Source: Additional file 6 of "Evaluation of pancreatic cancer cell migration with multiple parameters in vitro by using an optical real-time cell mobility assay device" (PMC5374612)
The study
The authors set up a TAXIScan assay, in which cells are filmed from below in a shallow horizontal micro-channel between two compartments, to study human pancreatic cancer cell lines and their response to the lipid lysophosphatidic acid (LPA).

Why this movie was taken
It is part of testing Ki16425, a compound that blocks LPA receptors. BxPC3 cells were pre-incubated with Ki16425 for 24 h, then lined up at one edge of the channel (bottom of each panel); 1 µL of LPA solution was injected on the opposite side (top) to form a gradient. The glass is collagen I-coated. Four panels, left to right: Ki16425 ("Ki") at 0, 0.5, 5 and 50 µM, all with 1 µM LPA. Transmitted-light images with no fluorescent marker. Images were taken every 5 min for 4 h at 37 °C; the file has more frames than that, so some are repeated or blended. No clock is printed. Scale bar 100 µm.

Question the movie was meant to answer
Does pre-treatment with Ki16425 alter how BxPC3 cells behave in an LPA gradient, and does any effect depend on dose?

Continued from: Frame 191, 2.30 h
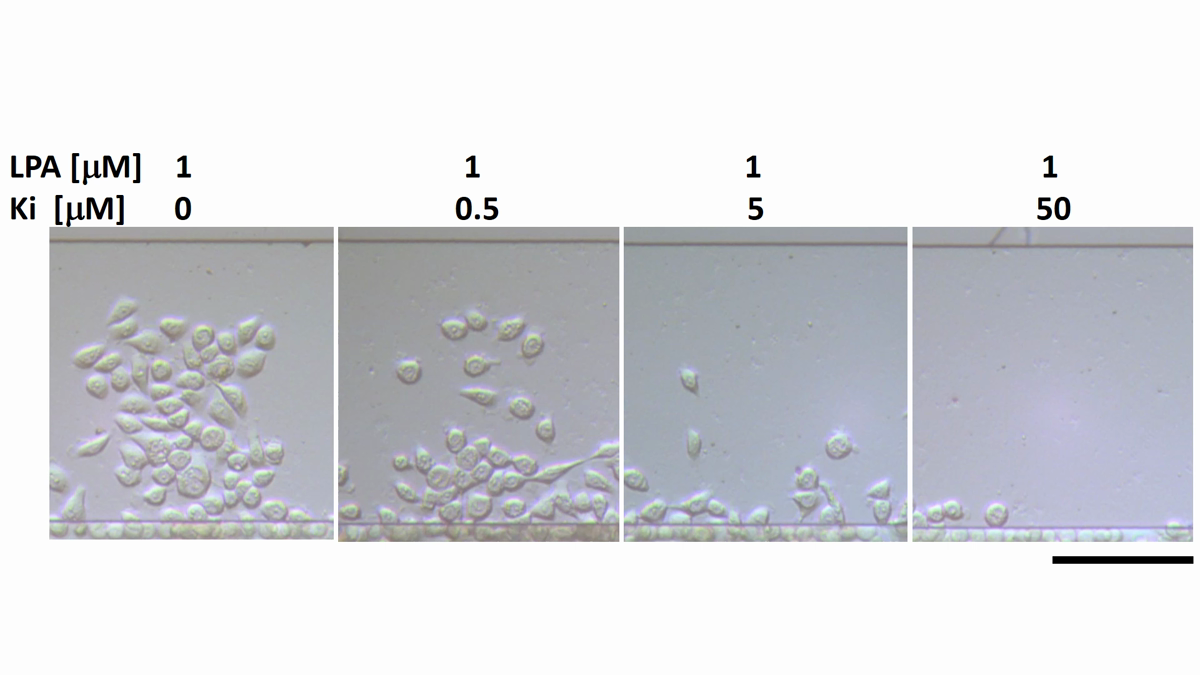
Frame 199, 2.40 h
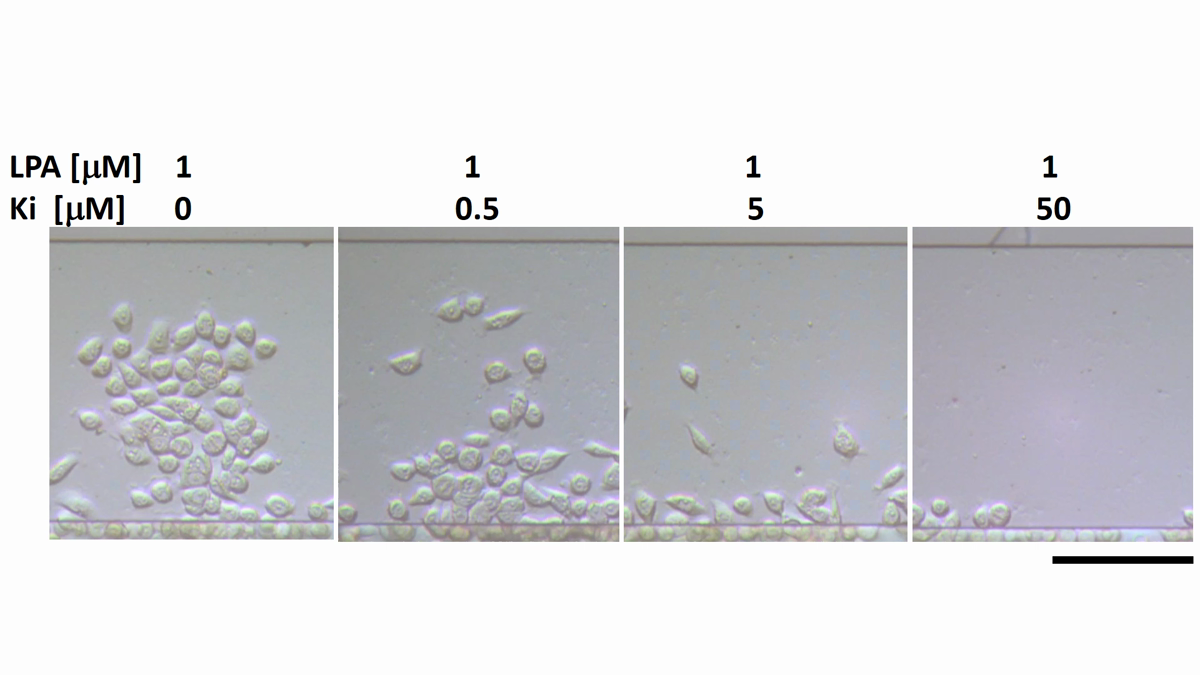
The low-dose BxPC3 cells have caught up with the untreated front, while cells at 50 µM move without advancing up the gradient. Untreated leaders still hold near 150 µm, changing shape and shuffling against each other. At 0.5 µM, two leaders gain about 10-14 µm to reach about 155 µm, though another drops back a similar distance. Partial LPA1/3 block thus seems to delay these cells rather than cap their reach. The long strand behind them shortens and resolves into separate cells, probably because its adhesions released.

At 5 µM, the leader gains only about 3 µm. The formerly round cell higher up sprouts fine protrusions and becomes angular with little advance, while a cell nearer the edge slips back about 15 µm.

At 50 µM, one small cell apparently travels about 20 µm along the edge until it meets the round neighbour, which still carries its metaphase-like band and so is probably stalled by mitosis. The travelling cell's adhesion and contractility evidently work, so missing directional polarity is more likely than general toxicity, although cell-cell attraction could also steer it.

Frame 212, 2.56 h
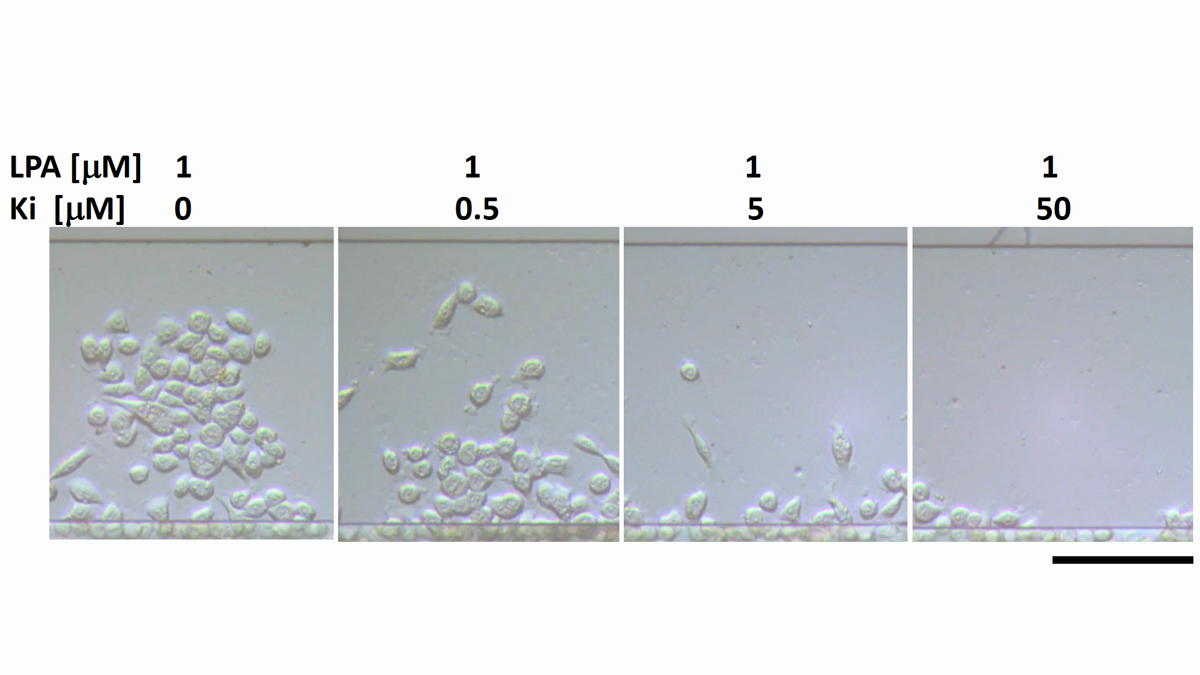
The BxPC3 cells at 5 µM Ki16425 can polarise along the gradient yet scarcely translocate. The angular cell formerly higher up becomes a spindle with a process toward LPA, but its body slips back a few micrometres; a neighbouring spindle also keeps a thin up-gradient process without advancing. Protrusion without net travel suggests poorly coupled traction or rear release, perhaps from reduced RhoA input, though alignment alone does not prove LPA sensing. The leader loses its teardrop shape and rounds up, gaining only 2-3 µm.

At 0.5 µM, three leaders link into a short chain and one gains about 9 µm, reaching roughly 165 µm and passing the untreated front. Followers slip back up to about 15 µm, so their progress is uneven. Untreated leaders reshuffle near 145-150 µm without net advance.

At 50 µM, the large banded round cell gives way within one imaging step to a smaller cell without a band, which then flattens. It has probably left mitosis, though whether it divided cannot be told among newly emerging neighbours. The small cell that met it apparently moves off again, arguing against lasting attraction. A cell at the side reaches about 25 µm in, but there is still no sustained advance.

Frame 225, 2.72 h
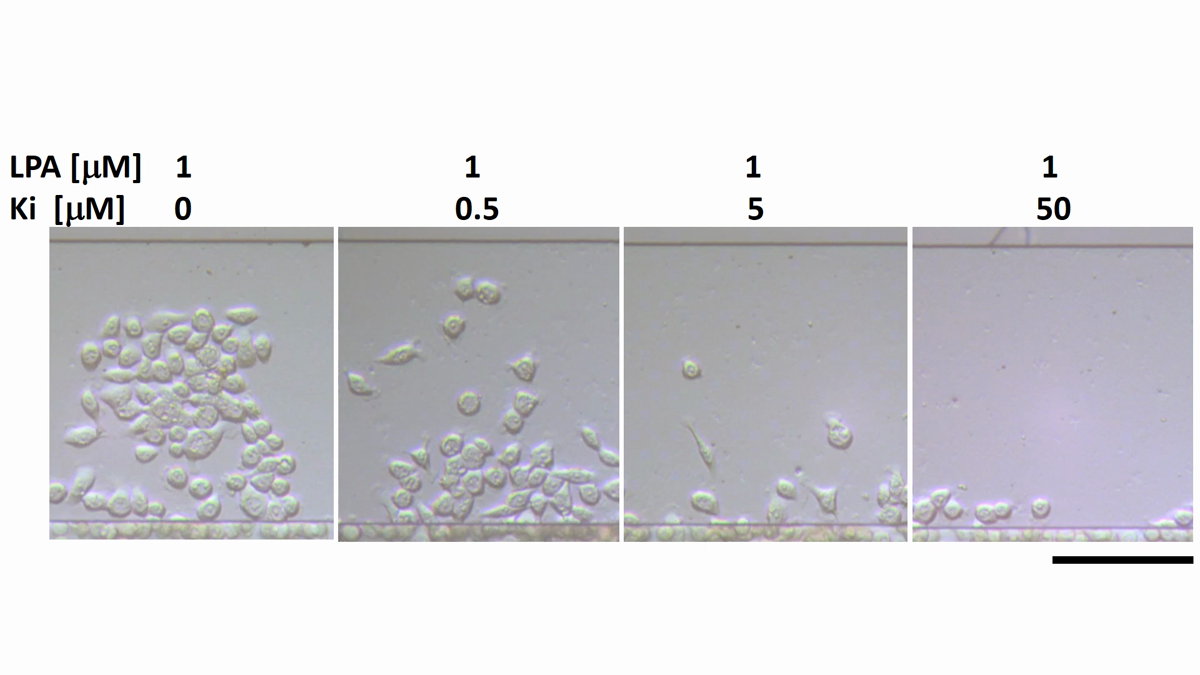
The BxPC3 cells at 5 µM Ki16425 can still complete a migration cycle, though slowly. The thicker spindle withdraws its rear and rounds up toward the process pointing at LPA, carrying its body up to about 10 µm forward; this qualifies my idea of poor rear release. Its thinner neighbour keeps its long process but does not advance, and the leader also stays put, so traction remains inconsistent between cells.

At 50 µM, one cell, probably the one that has just left mitosis, travels about 25 µm along the edge over two imaging steps but gains under 10 µm toward LPA. That is about 2.5 µm/min, faster than the early untreated leaders, so the motor machinery works. Lost directional guidance is the likelier deficit, although one cell cannot establish it. In mouse pancreatic cancer cells, Ki16425 likewise abolished chemotaxis to serum LPA without lowering cell speed [PMC6863394].

At 0.5 µM, the leading chain breaks: two cells stay paired near 165-170 µm while the third shortens, rounds and drops back about 10 µm, probably after losing front adhesion. The untreated front still holds near 145-150 µm as cells behind it rearrange, consistent with a limit on forward drive rather than motility.

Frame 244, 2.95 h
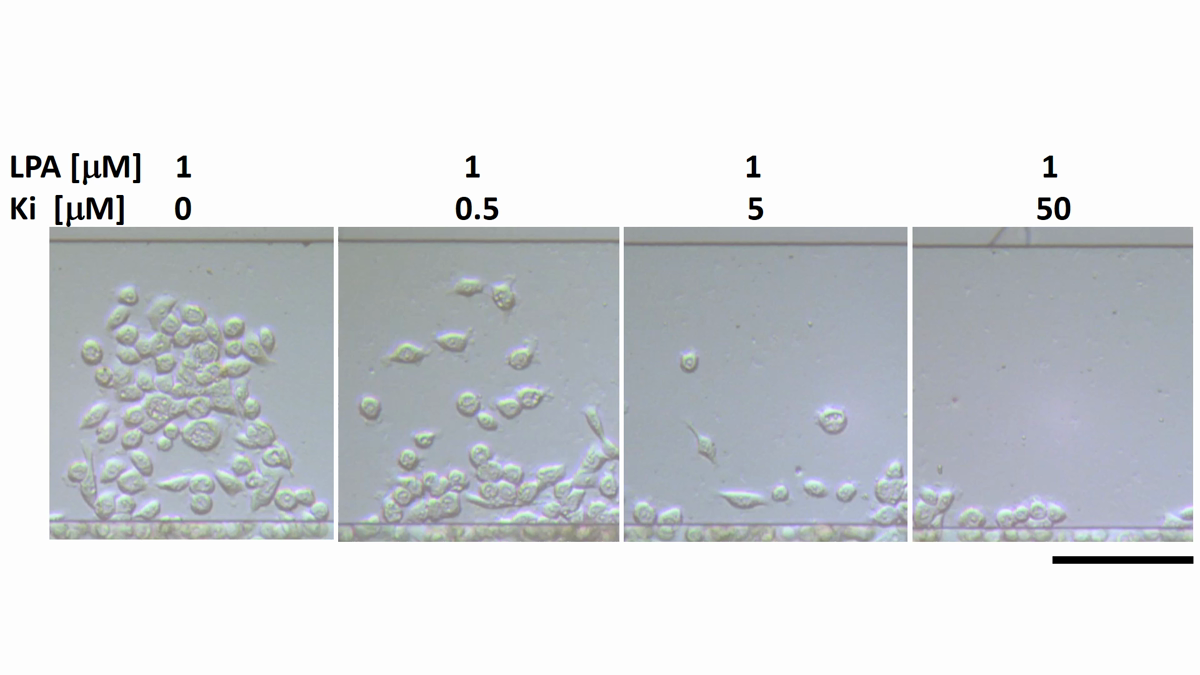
The untreated BxPC3 cells can still push beyond their plateau: one leader gains roughly 15-20 µm and reaches about 160-165 µm, while most of the front remains near 150 µm or below. My position-dependent limit is therefore not absolute; cell-to-cell variation, or brief escape from crowding, probably contributes.

At 0.5 µM, the paired leaders separate sideways without advancing, and two cells behind them slip back about 12-17 µm, so forward drive is weakening here too.

At 5 µM, the leader gains about 6 µm and the formerly spindle-shaped cell rounds up about 9 µm further in. Its thinner neighbour extends and then withdraws its rear for almost no gain, showing release without effective traction. Near the edge, one cell elongates across the gradient, consistent with polarity that is no longer guided by LPA.

At 50 µM, more cells emerge and form a touching row within about 15 µm of the edge. Recruitment thus persists without sustained advance; crowding or cell-cell adhesion could hold them together.

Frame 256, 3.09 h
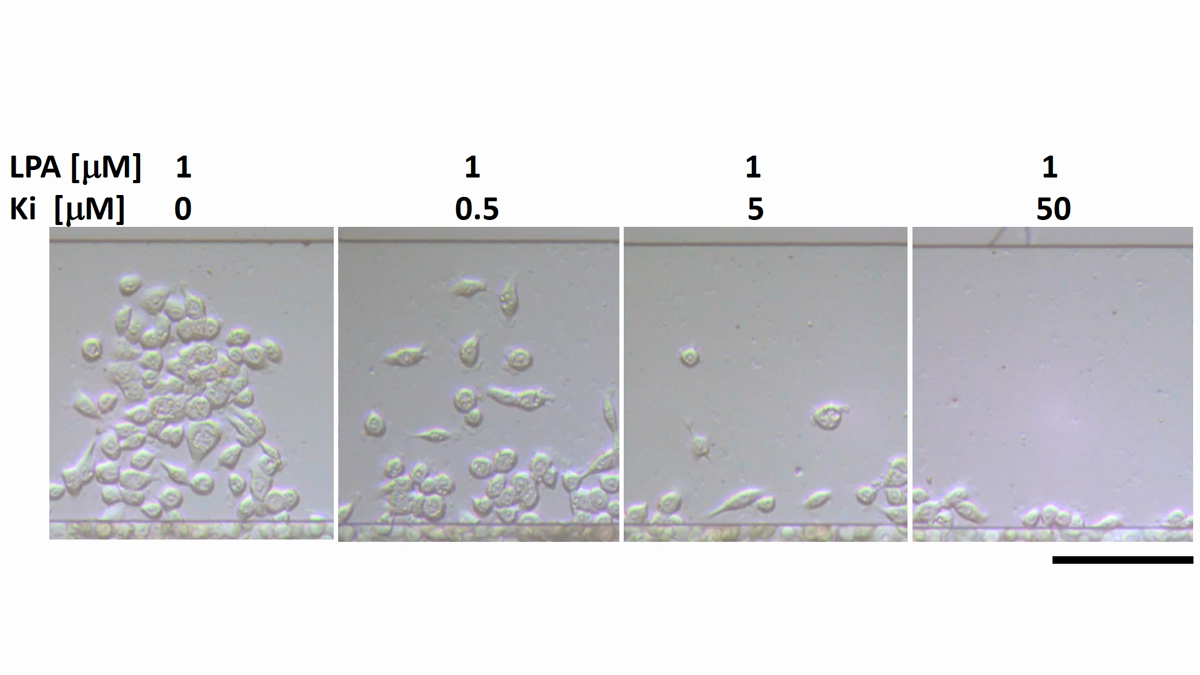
The BxPC3 cells at 50 µM Ki16425 still polarise, but along the channel edge rather than up the gradient. A rounded cell apparently stretches within one imaging step into a spindle about 35 µm long, then shortens again in almost the same place. The touching row loosens and its cells settle several micrometres closer to the edge, while another spindle forms alongside. Cell-cell adhesion was therefore not what mainly held them back; poorly guided, short-lived polarity remains likelier.

At 5 µM, the leader gains only 2-3 µm. The thin-tailed neighbour draws into a compact body with fine processes and no advance, while two cells near the edge turn obliquely toward LPA without travelling far, so alignment is not wholly lost.

At 0.5 µM, the two leaders hold place, and one follower rounds up, then repolarises along the gradient after moving mostly sideways.

The untreated front gains about 8-10 µm, its leader nearing 170 µm, while flank cells slip back. Several cells share this gain, so the earlier plateau looks more like a pause than a ceiling.

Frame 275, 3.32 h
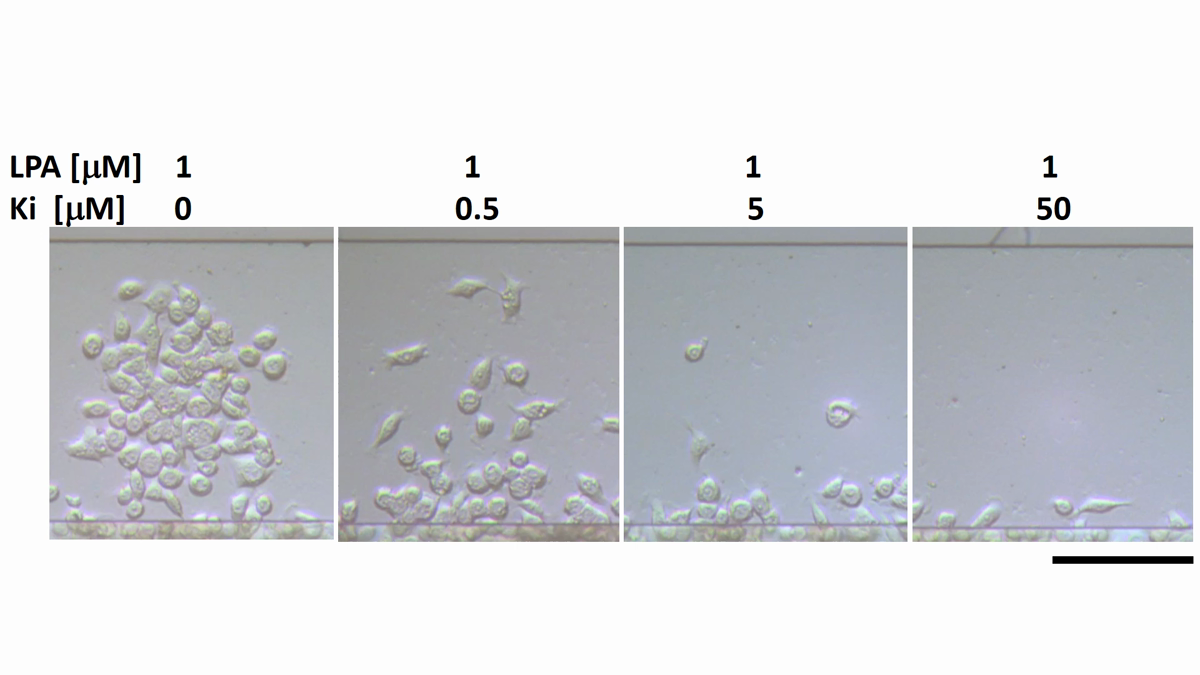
The BxPC3 cells past the edge now rearrange far more than they advance, even without Ki16425. The untreated leader slips back about 4 µm to near 165 µm, while cells behind it change shape and the zone beside the edge thins out. The recent gain was therefore a brief surge; weakened gradient or crowding may limit forward drive.

At 0.5 µM, the two leaders stay tethered without advancing, and two followers slip back about 10-17 µm. Between them and the edge, two cells lying end to end stretch into a strand, then draw together and begin to part, so this strand was a joined pair rather than one poorly retracting cell. A large round cell beside them carries a dense central band and stays in place, as a cell in metaphase would. A nearby rounded cell repolarises obliquely toward LPA.

At 5 µM, more cells cross the edge, so recruitment continues late, but the leader gains only 3-4 µm and the larger cell moves mainly sideways.

At 50 µM, the touching row largely disappears back toward the edge, leaving a spindle aligned along it for several imaging steps. Crosswise polarity can thus persist, qualifying my "short-lived" description, yet still yields no up-gradient travel.

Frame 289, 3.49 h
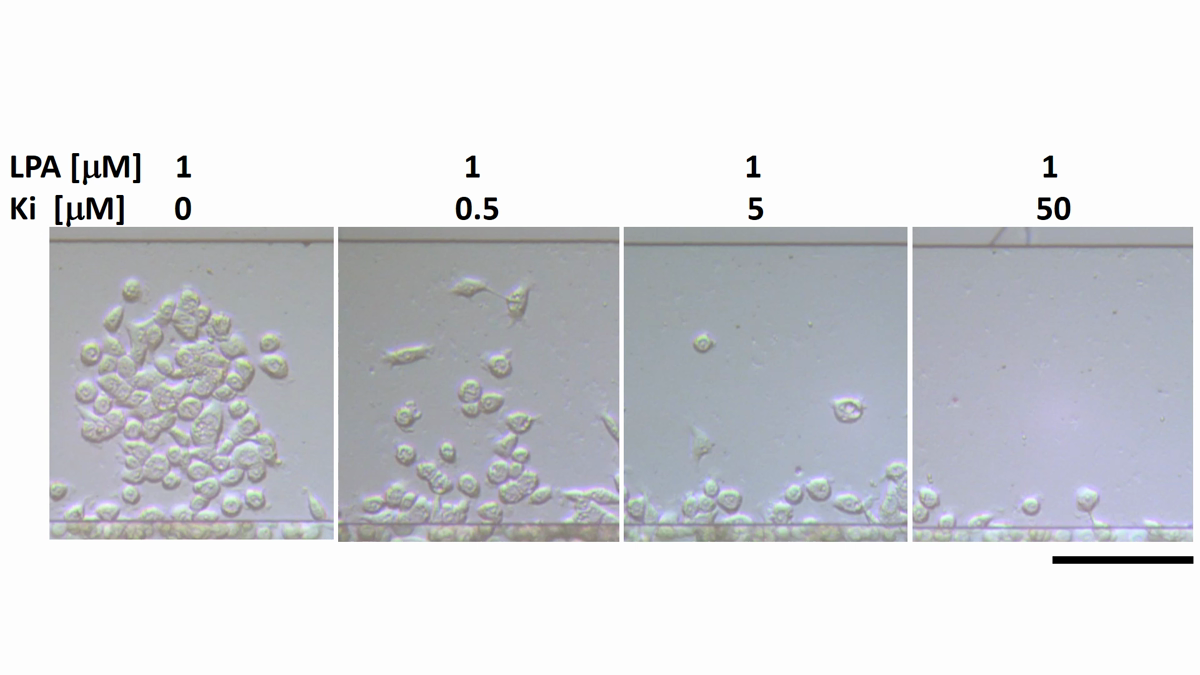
The BxPC3 cells at 50 µM Ki16425 switch out of crosswise polarity without gaining a sustained direction. The spindle along the edge first shifts its body to one end, keeping a long process and drawing a thin tether to the edge. It then withdraws the long process and rounds up roughly 20 µm in, still tethered. Contractility therefore works, but residual adhesion may hold the rear. Its small round neighbour travels about 20 µm along the edge with no advance, and another cell flattens back against it, which again favours lost guidance over lost motility.

At 5 µM, the leader gains about 6 µm to roughly 130 µm; the larger cell again moves mainly sideways, and the thin-tailed cell stays put.

At 0.5 µM, the leaders draw out their tether without advancing. One follower apparently slips back about 20 µm, while another gains about 10 µm and rounds up.

The untreated leader rounds up near 165 µm as cells behind flatten and pack together. Cell-cell adhesion, expected in this epithelial line, may be competing with forward drive.

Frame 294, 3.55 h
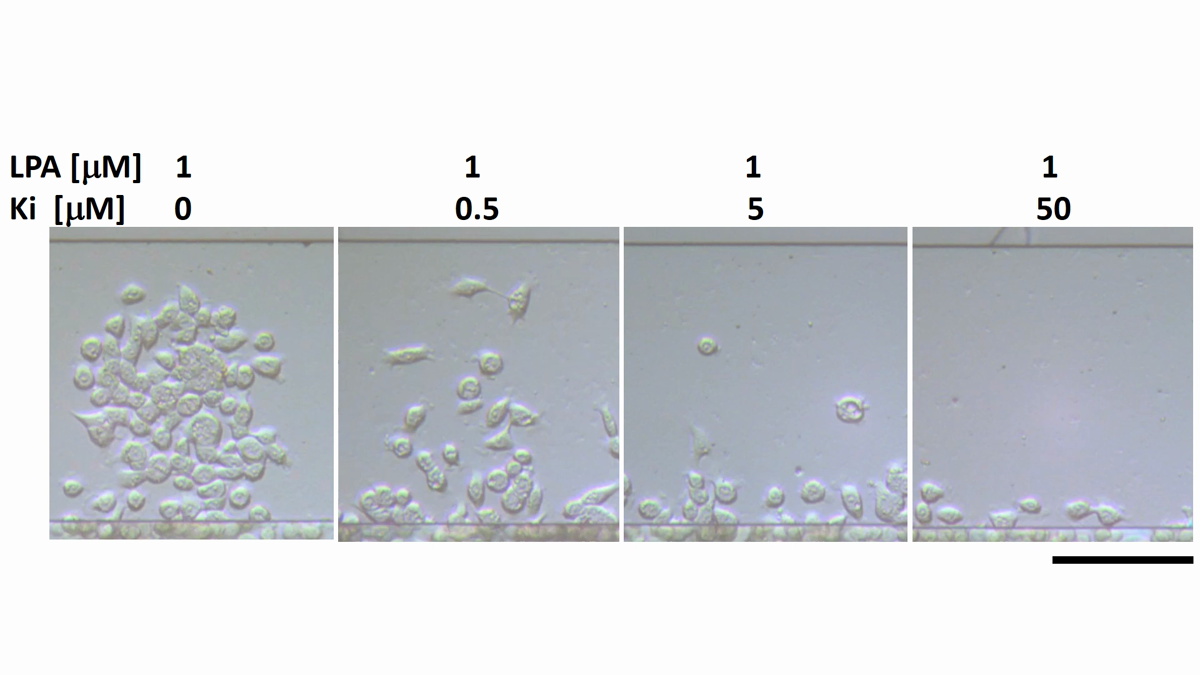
The BxPC3 cells at 50 µM Ki16425 again respread without gaining ground. In this single imaging step the tethered round cell flattens and slips back roughly 10 µm toward the edge, while a second cell emerges at the tether's far end and the two stay joined by a short bridge. The tether therefore probably linked two cells, perhaps through cell-cell adhesion or unfinished separation, and was not simply a rear stuck to collagen as I suggested. Shortening of the bridge could have pulled both bodies together. A flattened neighbour apparently shifts almost 20 µm along the edge, adding to the case that motility outlasts guidance.

At 5 µM, the leader slips back about 3 µm and the larger cell rounds up in place. Near the edge, one cell turns from crosswise to along the gradient without travelling far.

At 0.5 µM, the leaders remain tethered and the followers mainly reshape or move sideways. The untreated leader respreads with a slight backward slip, and a flank cell extends a pointed process outward, so protrusion continues while net advance has stopped.

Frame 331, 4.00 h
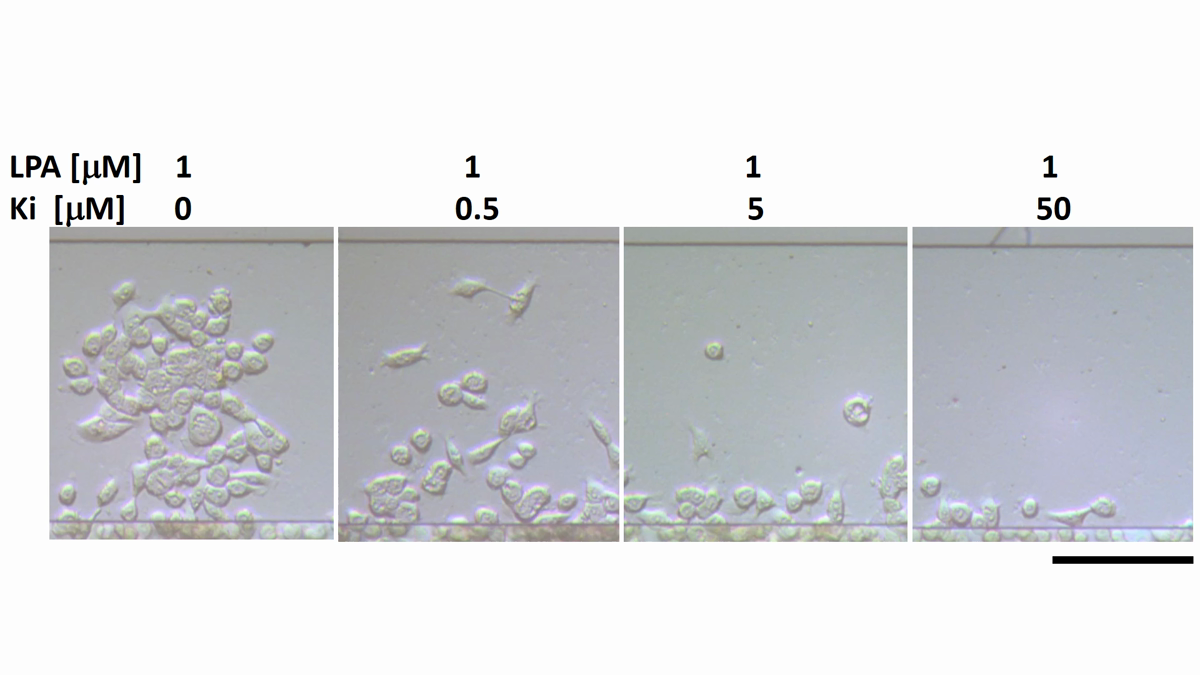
The untreated BxPC3 cells now draw together instead of advancing. The leader shifts only sideways near 165 µm, one flank cell gains about 10 µm, and cells behind it merge into tighter patches with gaps between them. Cell-cell adhesion, probably through E-cadherin, may now rival forward drive.

At 0.5 µM, the leaders hold their tether near 168 µm while rounded followers slip back about 5-15 µm and gather. At 5 µM, the leader slips back to about 125 µm. At 50 µM, one cell of the joined pair stretches crosswise into a roughly 35 µm spindle while its partner rounds up; none is beyond about 30 µm. The cells' stillness after 3.71 h is not arrest, because the last recorded image is held from then on.

Overall, Ki16425 reduced recruitment and sustained advance with dose: the area cells occupy beyond the edge ends at roughly half the untreated value at 0.5 µM, a fifth at 5 µM and a tenth at 50 µM. Shape change and movement along the edge survived. That fits LPA1/3 supplying much of the directional drive, but unequal starts, no LPA-free control and possible off-target effects at 50 µM limit the inference.

